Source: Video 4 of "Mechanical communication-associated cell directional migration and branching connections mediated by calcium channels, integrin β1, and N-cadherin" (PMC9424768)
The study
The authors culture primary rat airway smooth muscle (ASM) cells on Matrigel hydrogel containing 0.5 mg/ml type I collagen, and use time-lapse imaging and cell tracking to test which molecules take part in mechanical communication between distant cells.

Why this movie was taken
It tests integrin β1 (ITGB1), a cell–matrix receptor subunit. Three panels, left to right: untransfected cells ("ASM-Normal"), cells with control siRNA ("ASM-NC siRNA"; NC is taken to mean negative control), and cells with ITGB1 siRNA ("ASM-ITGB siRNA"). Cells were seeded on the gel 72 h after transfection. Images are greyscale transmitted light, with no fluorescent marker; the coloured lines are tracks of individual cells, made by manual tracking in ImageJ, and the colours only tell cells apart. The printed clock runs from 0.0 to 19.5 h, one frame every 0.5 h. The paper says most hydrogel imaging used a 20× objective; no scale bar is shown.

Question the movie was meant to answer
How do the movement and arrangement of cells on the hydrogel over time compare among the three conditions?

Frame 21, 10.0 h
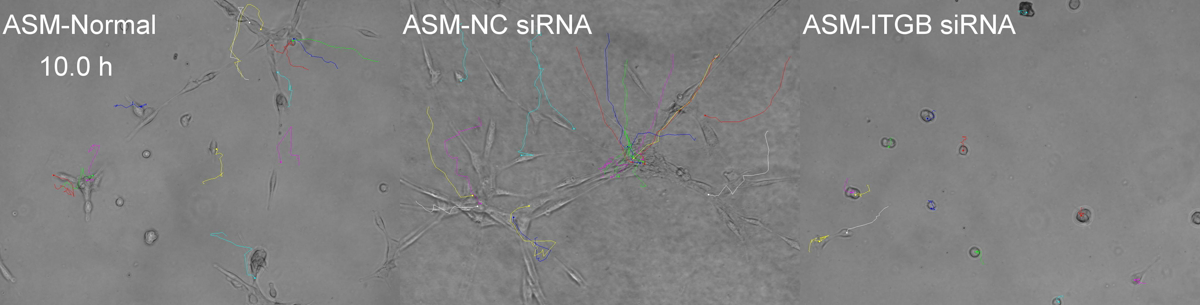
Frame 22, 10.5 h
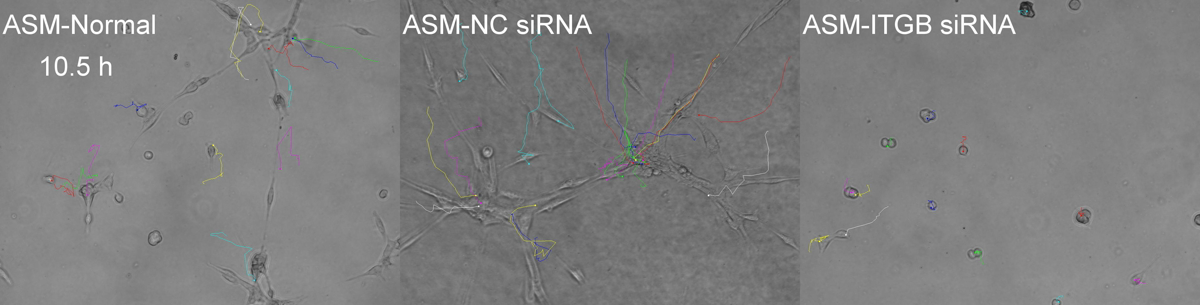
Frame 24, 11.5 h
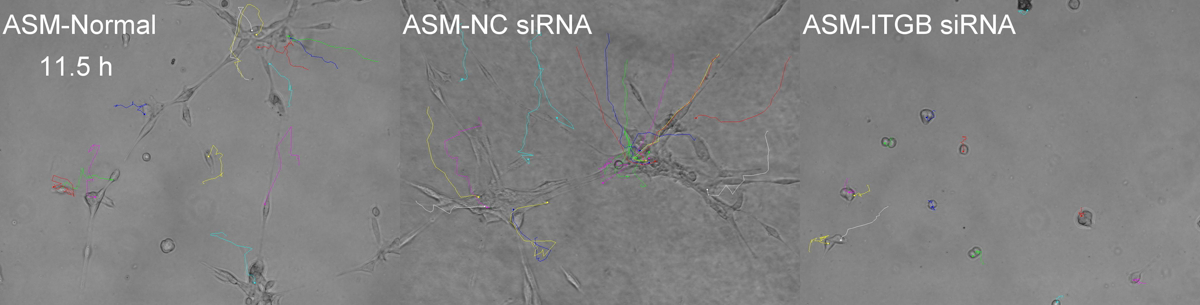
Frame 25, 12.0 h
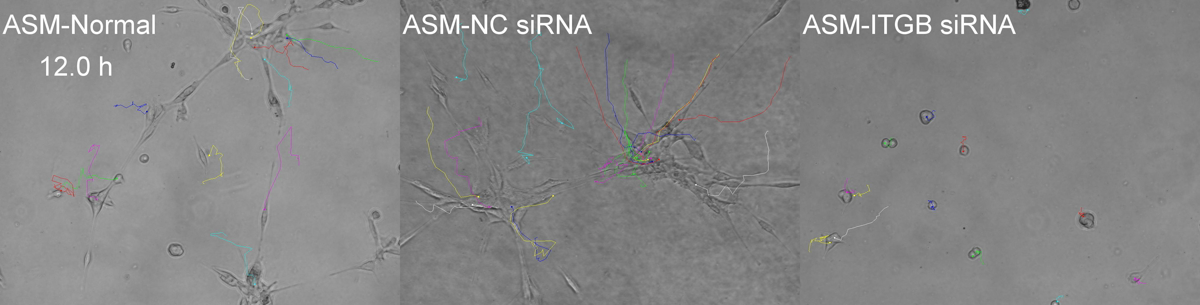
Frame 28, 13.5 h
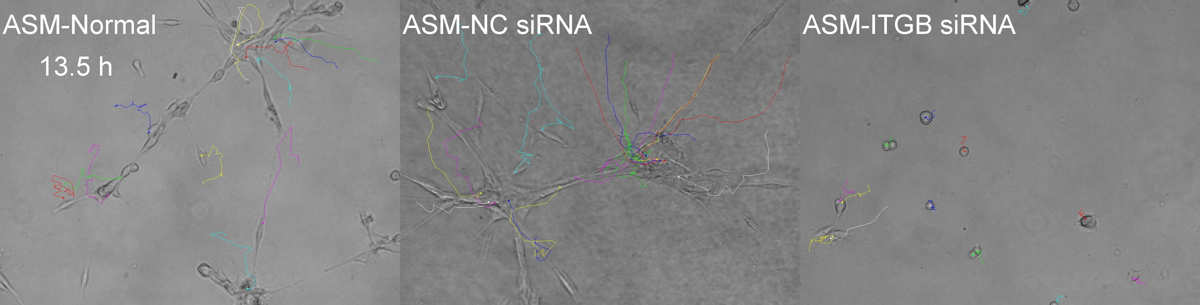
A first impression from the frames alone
A rounded, unspread aggregate accelerates toward the lower clump, starting before visible contact. Seen: the aggregate barely moves for most of 9 h. From about 10 h its steps per frame grow larger through about 12 h, taking it roughly two of its own diameters toward the lower clump while it keeps a compact outline with no resolved process. My earlier note put the start nearer 12 h; the close-up places it earlier. Inference: an approach that quickens as distance closes would suit a gel displacement field that strengthens near a contractile source, or an unseen tether shortening. Steady self-propelled crawling need not accelerate in this way. The object is almost a passive tracer of what the gel is doing.

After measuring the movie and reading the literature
Round cell clump speeds up toward contracting neighbours
One small round clump of muscle cells that had barely moved for nine hours sped up toward a larger contracting clump before they visibly touched; what moves it is untested, because one inert speck elsewhere in the view was carried in a similar way but the two specks beside this clump were not.

The tests that would identify the cause (beads in the path, membrane label, ablation or blebbistatin during approach) cannot be run on this movie, and the nearest substitute went against simple gel transport. What is seen is the motion of one aggregate.

In the untransfected panel a compact aggregate creeps about 15 pixels in eight hours. From 9.5 h its half-hour steps grow from under 2 to about 14 pixels, roughly 7 to 57 um/h, and fall after it touches a spindle cell of the lower clump at frame 27. Acceleration begins at a visible gap of about 135 um. From frame 21 until contact it heads within 10 degrees of the spindle tip. It stays round with no resolved process. Drift is excluded, since neighbours do not share the motion.

What moves it? One of seven specks followed, a faint rod at right, is carried toward another contracting clump and quickens from about 3.4 to 7.8 pixels per frame with no cell visibly attached; three more move toward a chain of cells. Passive transport therefore happens in this panel. But two specks 30-45 pixels to the side of the aggregate's start, about as far from the clump as it is, move 4-5 pixels and not toward the clump while it travels 42. Nothing trackable lies in its path, and no speck reaches its speed. Either the pull is confined to the zone ahead of the spindle or the aggregate crawls. The gap showed no more contrast than random background in frames 19-24, while visible processes stood out; a thinner tether remains possible. Acceleration alone does not separate these.

Among 144 round tracks in five movies, seven were fast; four were viewed and three resemble this case, two of 13 in this panel and one in Video5, whose steps do not rise steadily. The ML-7 track has processes and was rejected; three were not viewed. Inhibitor, knockdown and glass panels gave no other hits, but two Normal panels gave none either, so the contrast says nothing about cause.

The paper describes distant attraction through sensed traction and plots average speeds; it does not track this aggregate or plot speed against distance. Beads moving toward contractile masses on Matrigel are published, as is joint creep of cells and gel. What is left as new is one aggregate's time course. I judge it a real but ordinary example: gel transport about 40%, active crawling about 35%, hidden tether about 20%.

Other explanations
1. Active crawling or blebbing toward the traction source, the paper's reading (about 35%). For: side specks at equal distance from the clump do not follow; slight elongation and small front lobes at frames 25-26. Its peak of 57 um/h is a single step, so it is not directly comparable with the paper's whole-run means (up to about 50). Against: stays round, no lamellipodium resolved.
2. Unseen tether from the spindle tip (about 20%). For: heading locks onto the tip; tip fades into a faint extension at frames 24-26. Against: gap contrast in frames 19-24 is within random cell-free lines (percentiles 0.07-0.51; frame 21 is the nearest to a line), -0.3 to -0.8 against -1.4 to -3.7 for visible processes; the tip advances, not retracts, in those frames. Frames 25-26 were not tested this way, and a sub-resolution tether cannot be excluded.
3. Field drift, focus or splice (<2%): references move differently.
Acceleration alone separates none of 1, 2 and gel transport.

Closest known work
Nearest: PMC4571640 (passages opened): beads in Matrigel move toward contractile MDCK masses, halted by a ROCK inhibitor. Same passive transport; differs in cell type and in having no approaching aggregate. What is left as new is only the time course of one unspread aggregate (speed against gap before contact).
PMC9424768 (source, opened): same culture, distant attraction averaged over cells.
PMC6327038 (passages opened): endothelial network formation with tracked microspheres and permanent matrix displacement; no such curve in the passages read.
PMC6834294 (passages opened): cells and Matrigel creep together, up to about 150 um/h in its model; epithelial cells.
PMC2711623 (passages opened): cells on fibrin displace beads hundreds of um away, but by microns.
PMC11118126 (only a reference-list passage matched, so not assessed): follow-up on the same gel, by its abstract.
Search limited to open papers.

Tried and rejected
Drift as cause: rejected with specks and a neighbour cell. Tether by line contrast, with visible processes as positive controls: none found; an earlier profile hinted at a faint dark line that did not beat random lines. 'Almost a passive tracer': not supported by the 2 nearest specks, supported in kind by 1 accelerating speck elsewhere. I first described the 2 specks as behind the aggregate; their coordinates put them to its side, and this is corrected here. Of 7 specks, 1 was lost at frame 24, and the rod's track is unreliable after frame 36, where it reaches cell tips. An out-of-focus ring and the speck within it may lie at another depth and were not used as gel markers. Round-object tracking found few tracks in some panels, so frequencies are not estimated.

